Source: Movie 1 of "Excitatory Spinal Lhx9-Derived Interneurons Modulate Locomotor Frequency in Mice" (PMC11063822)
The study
The authors look for excitatory neuron groups in the mouse spinal locomotor network. They label, silence, activate and image Lhx9-derived neurons in isolated newborn spinal cords.

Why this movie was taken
To see calcium activity in these cells while drugs (8 µM 5-HT and 9 µM NMDA; title card "9 µM NMDA") induce locomotor-like activity. Lhx9CreERT2;GCaMP6f cords (P0–P3) carry the calcium indicator GCaMP6f in Lhx9-derived cells. The upper lumbar cord is cut across and the cut face imaged (10x objective, 10 frames/s). Top: transverse section, fluorescence in false colour (no colour bar; dark blue appears to be low, cyan to yellow higher), with cord outline and laminae I–X drawn on the left half; the right half is labelled "Ipsilateral". Bottom: processed ventral root (VR, motor output) traces, ipsilateral blue, contralateral green. Printed clock apparently reads h:min:s:tenths, 12.9 s at the end. No scale bar.

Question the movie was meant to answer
What is the calcium activity of Lhx9-derived cells on each side of the cord, and how does it relate in time to the ventral root activity?

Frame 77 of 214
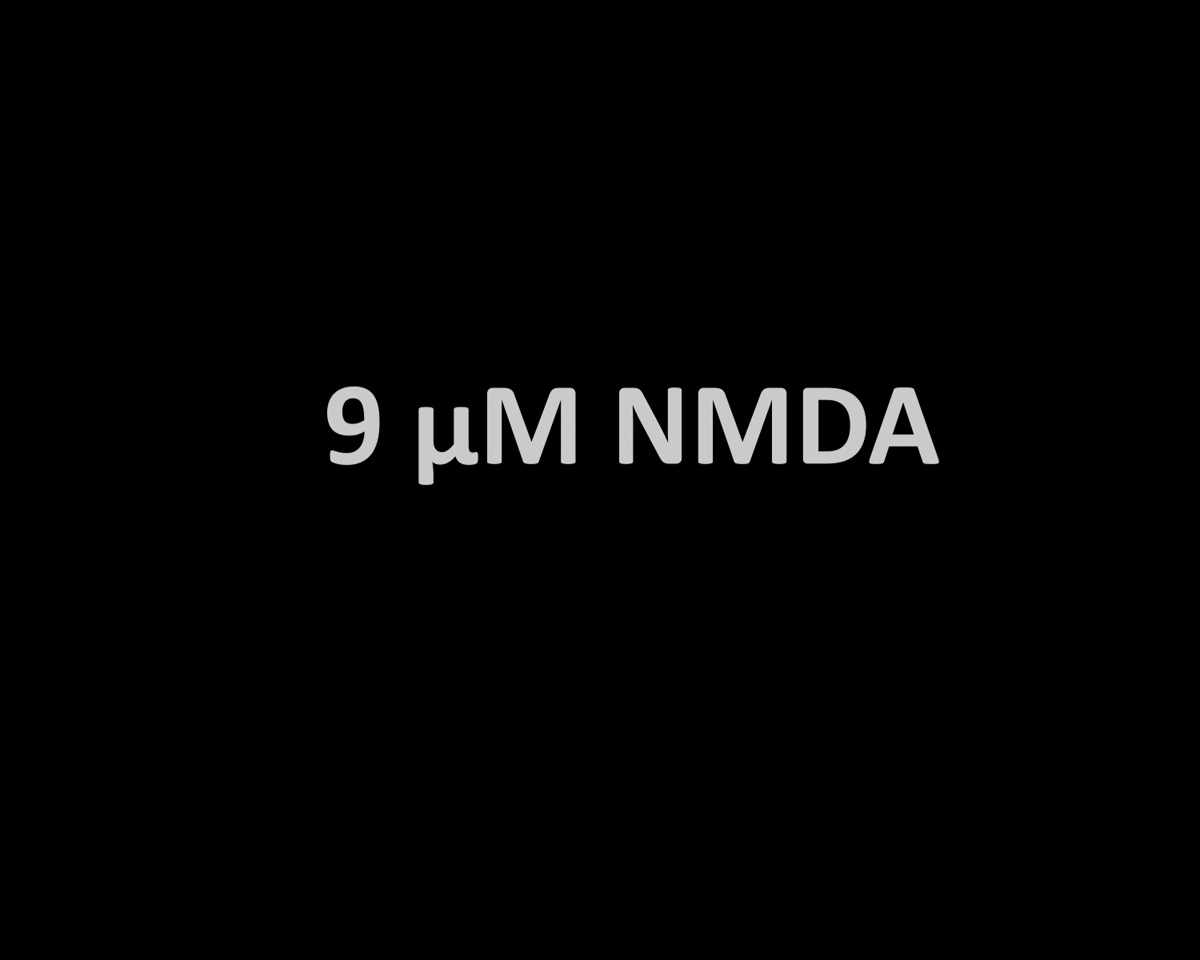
The lumbar cord of a newborn mouse holds a network that can produce the rhythm of walking without brain or limbs. In other work on isolated cords, NMDA supplies tonic glutamatergic excitation, 5-HT raises neuronal excitability and helps stabilise the rhythm, and motor neurons then burst every few seconds. Left and right upper lumbar ventral roots, which carry mainly flexor-related output, usually alternate because commissural neurons, partly through inhibition, keep the two sides out of phase.

Excitatory interneurons are thought to generate or transmit this drive, and Lhx9-derived neurons are the candidates here. Lhx9 is known from embryonic dI1 neurons, though the labelled population may be broader. When these cells fire, calcium enters and GCaMP6f brightens; it fades over hundreds of milliseconds, so it follows bursts better than single spikes. Imaging the cut face exposes both sides at once, and the ventral roots show when motor neurons are active. If the cells join the rhythm, their calcium should rise in a fixed phase with one root; tonically active or uninvolved cells should not.

The present frame is only a title card naming 9 µM NMDA. It identifies the drug condition, but the cord's activity is not yet visible.

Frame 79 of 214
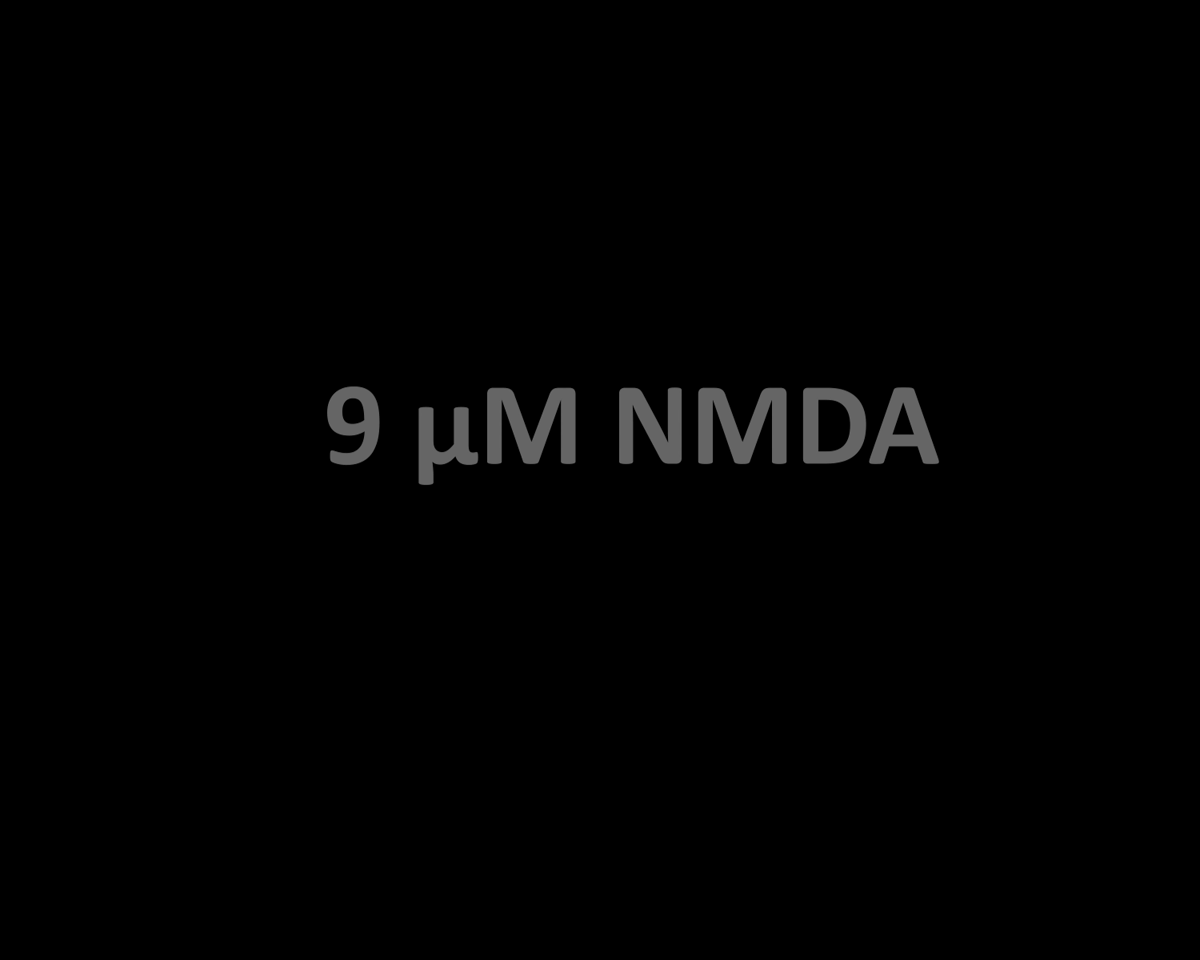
The cord and its Lhx9-derived neurons are still out of view: only the drug title is on screen, and its fading is a video transition, not a loss of GCaMP6f signal or a washout of NMDA. These frames therefore say nothing yet about calcium or motor output, and no rhythm can be inferred from them.

The title does tell us what state to expect when the tissue appears. The cord should already be under steady drug excitation, because NMDA and 5-HT are bathed on continuously, with no timed pulse. Any rise and fall in calcium on a scale of seconds would then have to come from the network and its cells, since the drive itself is constant. In other work, NMDA receptors' voltage-dependent magnesium block helps some spinal neurons turn such constant drive into oscillations, alongside synaptic interactions; whether Lhx9-derived cells do so is untested here.

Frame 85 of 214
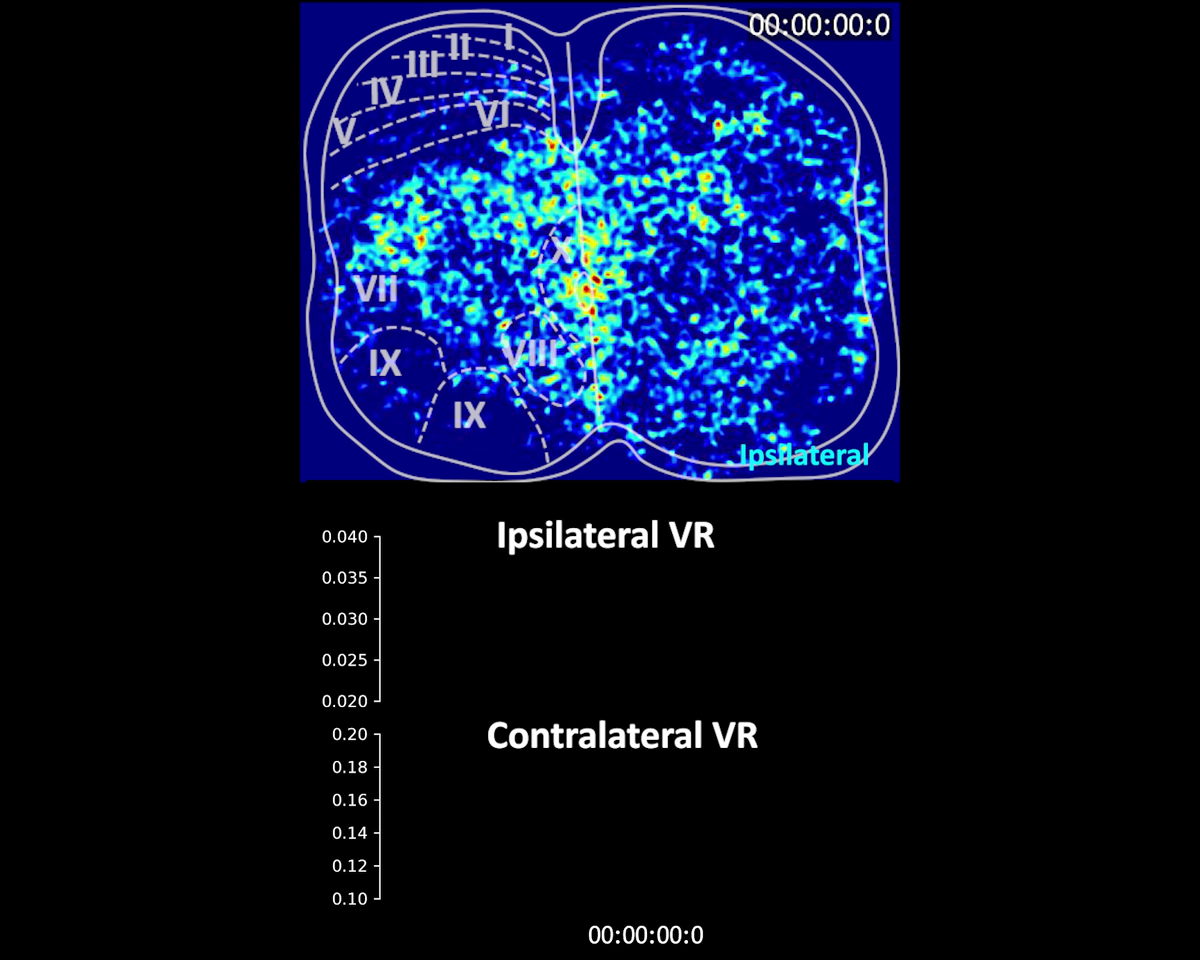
The Lhx9-derived neurons come into view at time zero, and their calcium signal lies mostly in the intermediate and medial grey matter, where much of the rhythm-generating and commissural circuitry sits in other work. On the contralateral half, GCaMP6f is strong across upper lamina VII, with more signal in VIII. Laminae I–V and the motor pools of lamina IX are much dimmer, which fits an interneuron population rather than motor neurons. The highest signal hugs the midline around lamina X and the central canal; cell bodies, crossing processes or overlapping out-of-focus fluorescence could all contribute. The ipsilateral half has a more scattered signal that reaches further dorsally and laterally.

One moment cannot separate firing from resting indicator level, and at this magnification the processed speckles need not be single cells. The stronger contralateral lamina VII signal could be one phase of an alternating rhythm or a fixed difference in labelling or focus. Neither ventral root trace has begun, so motor phase is unknown.

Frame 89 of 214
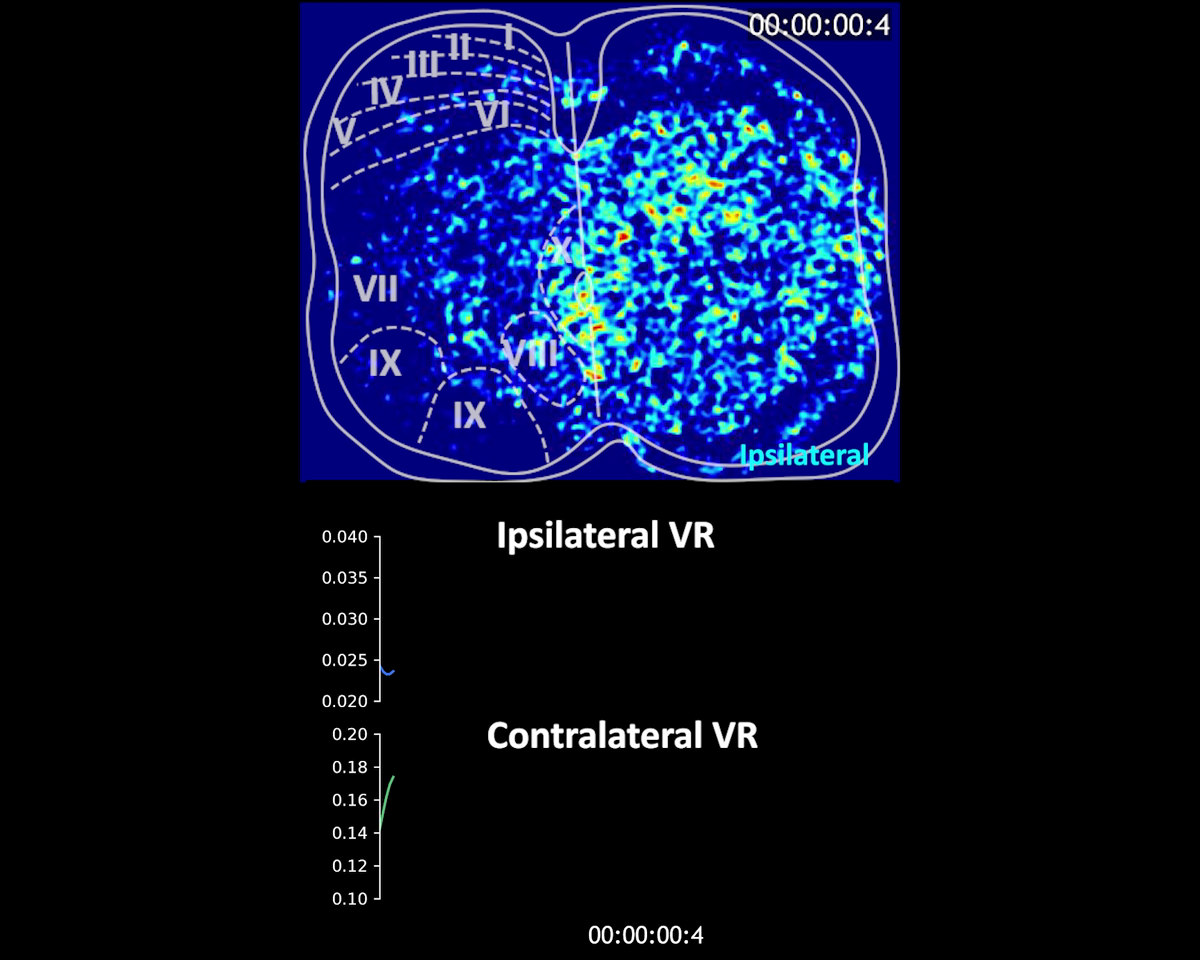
The Lhx9-derived neurons shift their calcium activity from the contralateral to the ipsilateral half within 0.4 s, as expected if the two sides take turns under constant drug drive. On the contralateral side, GCaMP6f fades steadily through lamina VII, most completely in its lateral part. Ipsilateral signal strengthens across the intermediate and ventral grey matter, mainly in the last 0.2 s. The earlier contralateral dominance was therefore largely transient, not a fixed labelling difference. Signal around lamina X persists, perhaps because inputs or fluorescence from both sides overlap there.

The phase relation is less obvious. The contralateral root climbs and begins to slow while calcium on its own side falls; the ipsilateral root sits near a low point and just turns upward as calcium there rises. Each side's neurons may lead their root, or smoothing may delay the motor traces; GCaMP6f's slow decay alone would make calcium late, not early. A full cycle is needed to distinguish a lead from antiphase.

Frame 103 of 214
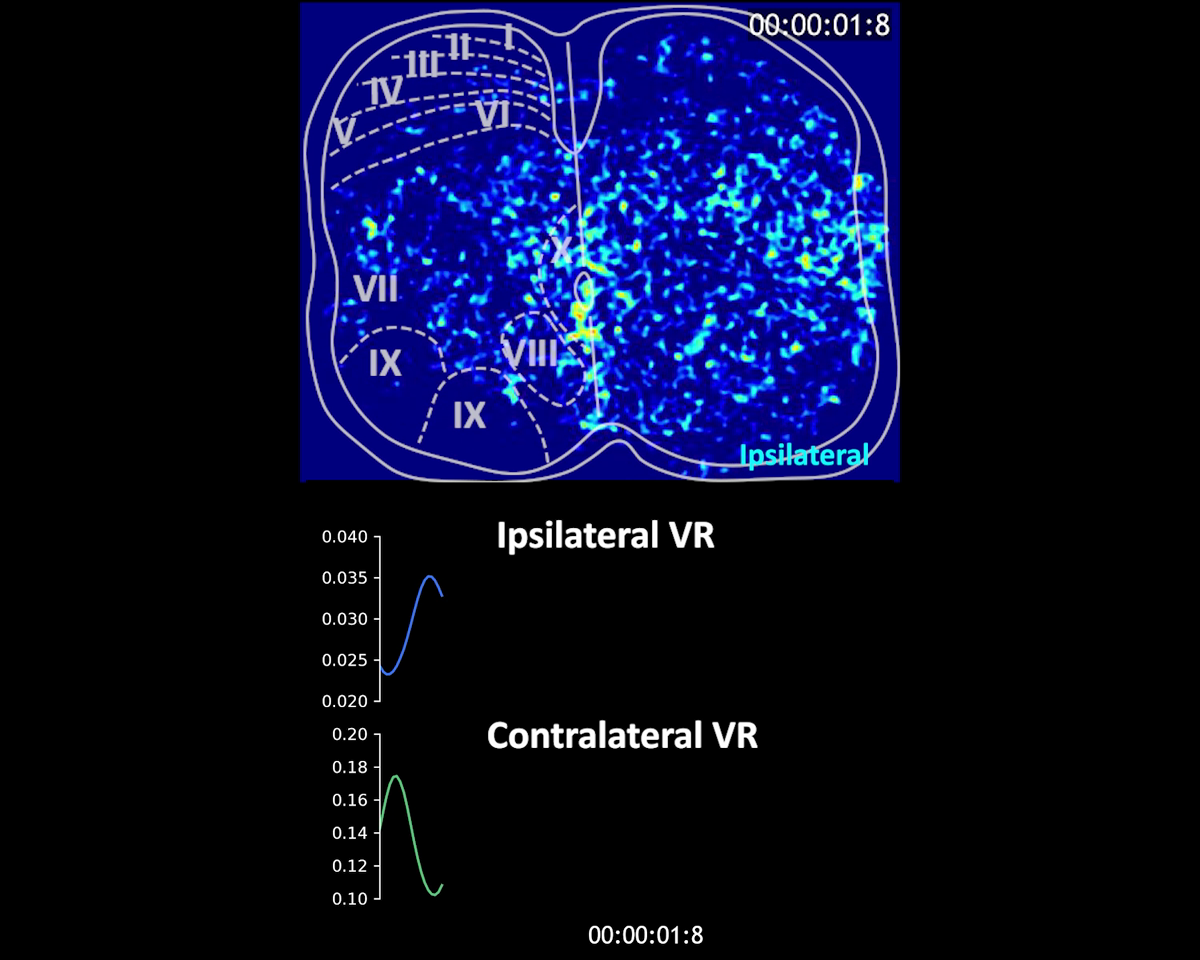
The Lhx9-derived neurons on the ipsilateral side complete a burst as motor output builds there, which favours an in-phase relation with an early lead over antiphase. Their calcium peaks around 1.0–1.2 s, strongest in the lateral intermediate grey matter, roughly mirroring upper lamina VII and its border with the deep dorsal horn. It then falls steeply, to less than half by 1.5–1.6 s, leaving a widespread tail. The ipsilateral root rises throughout the burst but peaks only near 1.4 s, as calcium collapses.

Meanwhile the contralateral root falls from about 0.5 to 1.6 s and lateral lamina VII on that side stays nearly silent. A faint signal returns there by 1.8 s, just as that root turns upward. Alternating inhibition probably shapes this handover, but ending the burst could also involve intrinsic adaptation. The lead fits premotor drive without proving it, since trace processing could shift the timing. Midline signal rises and roughly halves with the ipsilateral burst but never empties, so it follows the rhythm in a damped form, through crossing processes or through light from the active side.

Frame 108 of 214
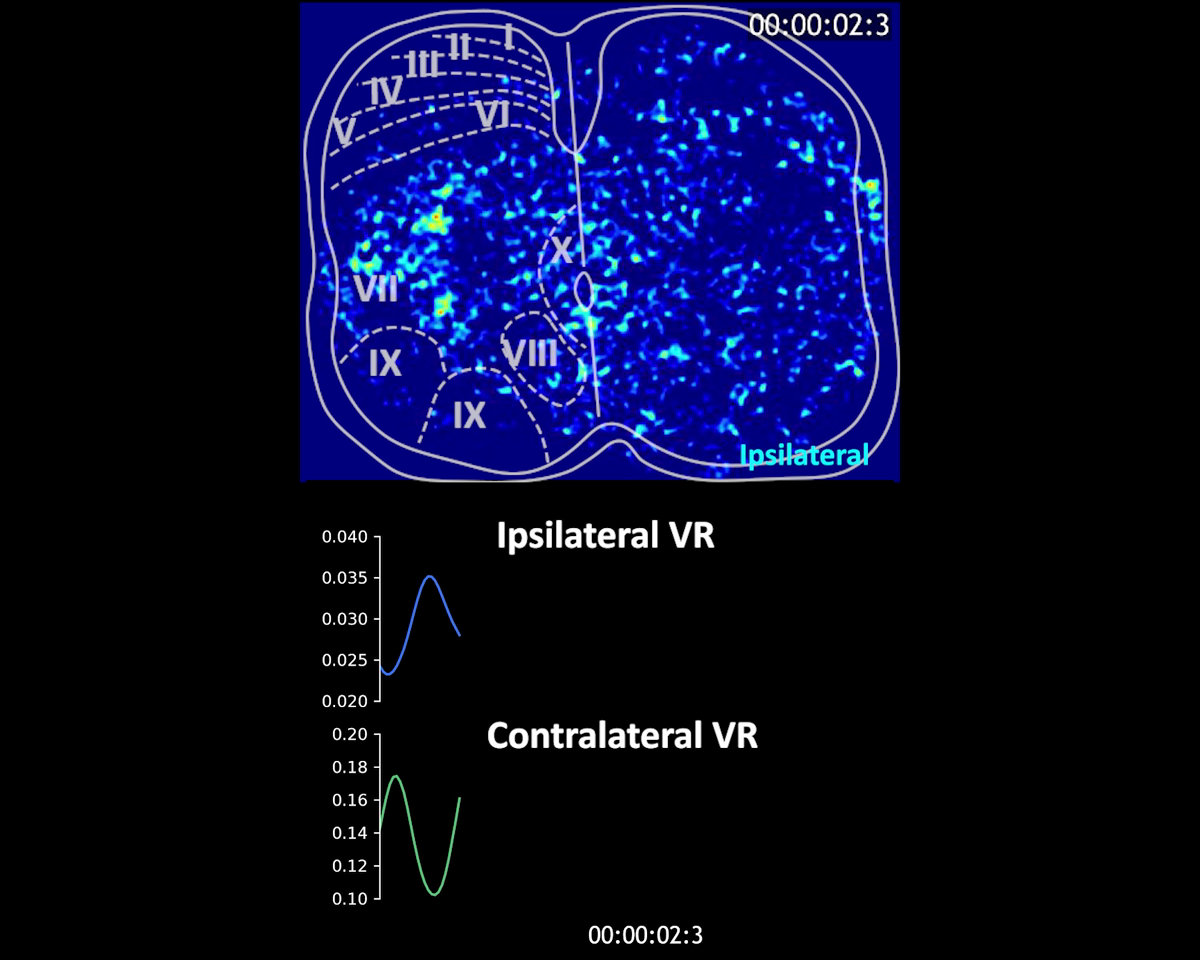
The network hands activity back to the contralateral side, and its Lhx9-derived neurons there enter a second active phase. Their calcium builds in lateral and upper lamina VII from 1.8 s and holds near its new level from about 2.0 to 2.3 s, while the contralateral root climbs steeply from its trough near 1.6 s. The return to much the same territory active at time zero, again on the rising phase of its own root, supports recruitment with ipsilateral-type timing on both sides rather than antiphase.

Ipsilateral signal does not stop at the root's peak but fades as a graded tail, still widespread at 1.8–2.0 s and nearly gone by 2.3 s. GCaMP6f in neurons takes a few hundred milliseconds to lose half its signal after a short train of spikes (PMC5138832), so much of this tail could follow firing that has already ended; some late-firing cells are also possible. The two sides therefore overlap in calcium more than they may in spikes. Reciprocal inhibition probably helps suppress the ipsilateral side. Midline signal also weakens by 2.3 s, so it is not constant.

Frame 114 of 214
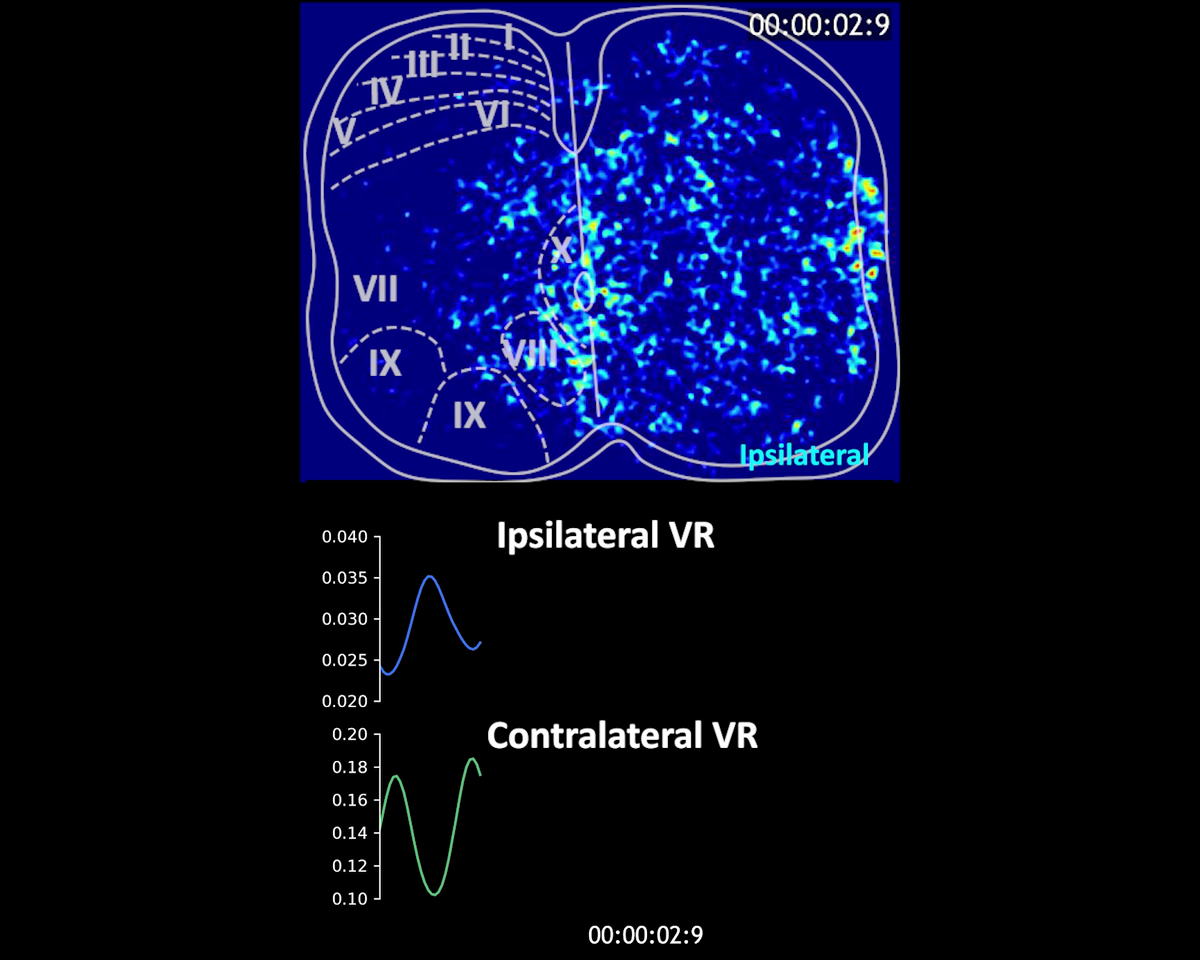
The network completes its first full cycle and switches sides again. Contralateral Lhx9-derived neurons peak in upper and lateral lamina VII at about 2.4 s, then fade until lateral VII is almost silent by 2.8–2.9 s. Their root keeps climbing and peaks near 2.7 s, about 2.2 s after its previous peak. Calcium again declines before the motor peak, so the contralateral early lead now repeats, although smoothing of the root trace could still create part of it.

Ipsilateral neurons become more active as their root passes its trough near 2.7 s and turns upward, repeating the first handover. Their strongest signal is at the lateral cord margin, where axons or edge motion could contribute as well as cell bodies.

Contralateral signal around X, VIII and medial VII persists, even strengthening by 2.9 s, while lateral VII is quiet. Medial cells may therefore follow a different phase, or this may be commissural processes receiving or carrying activity across the midline.

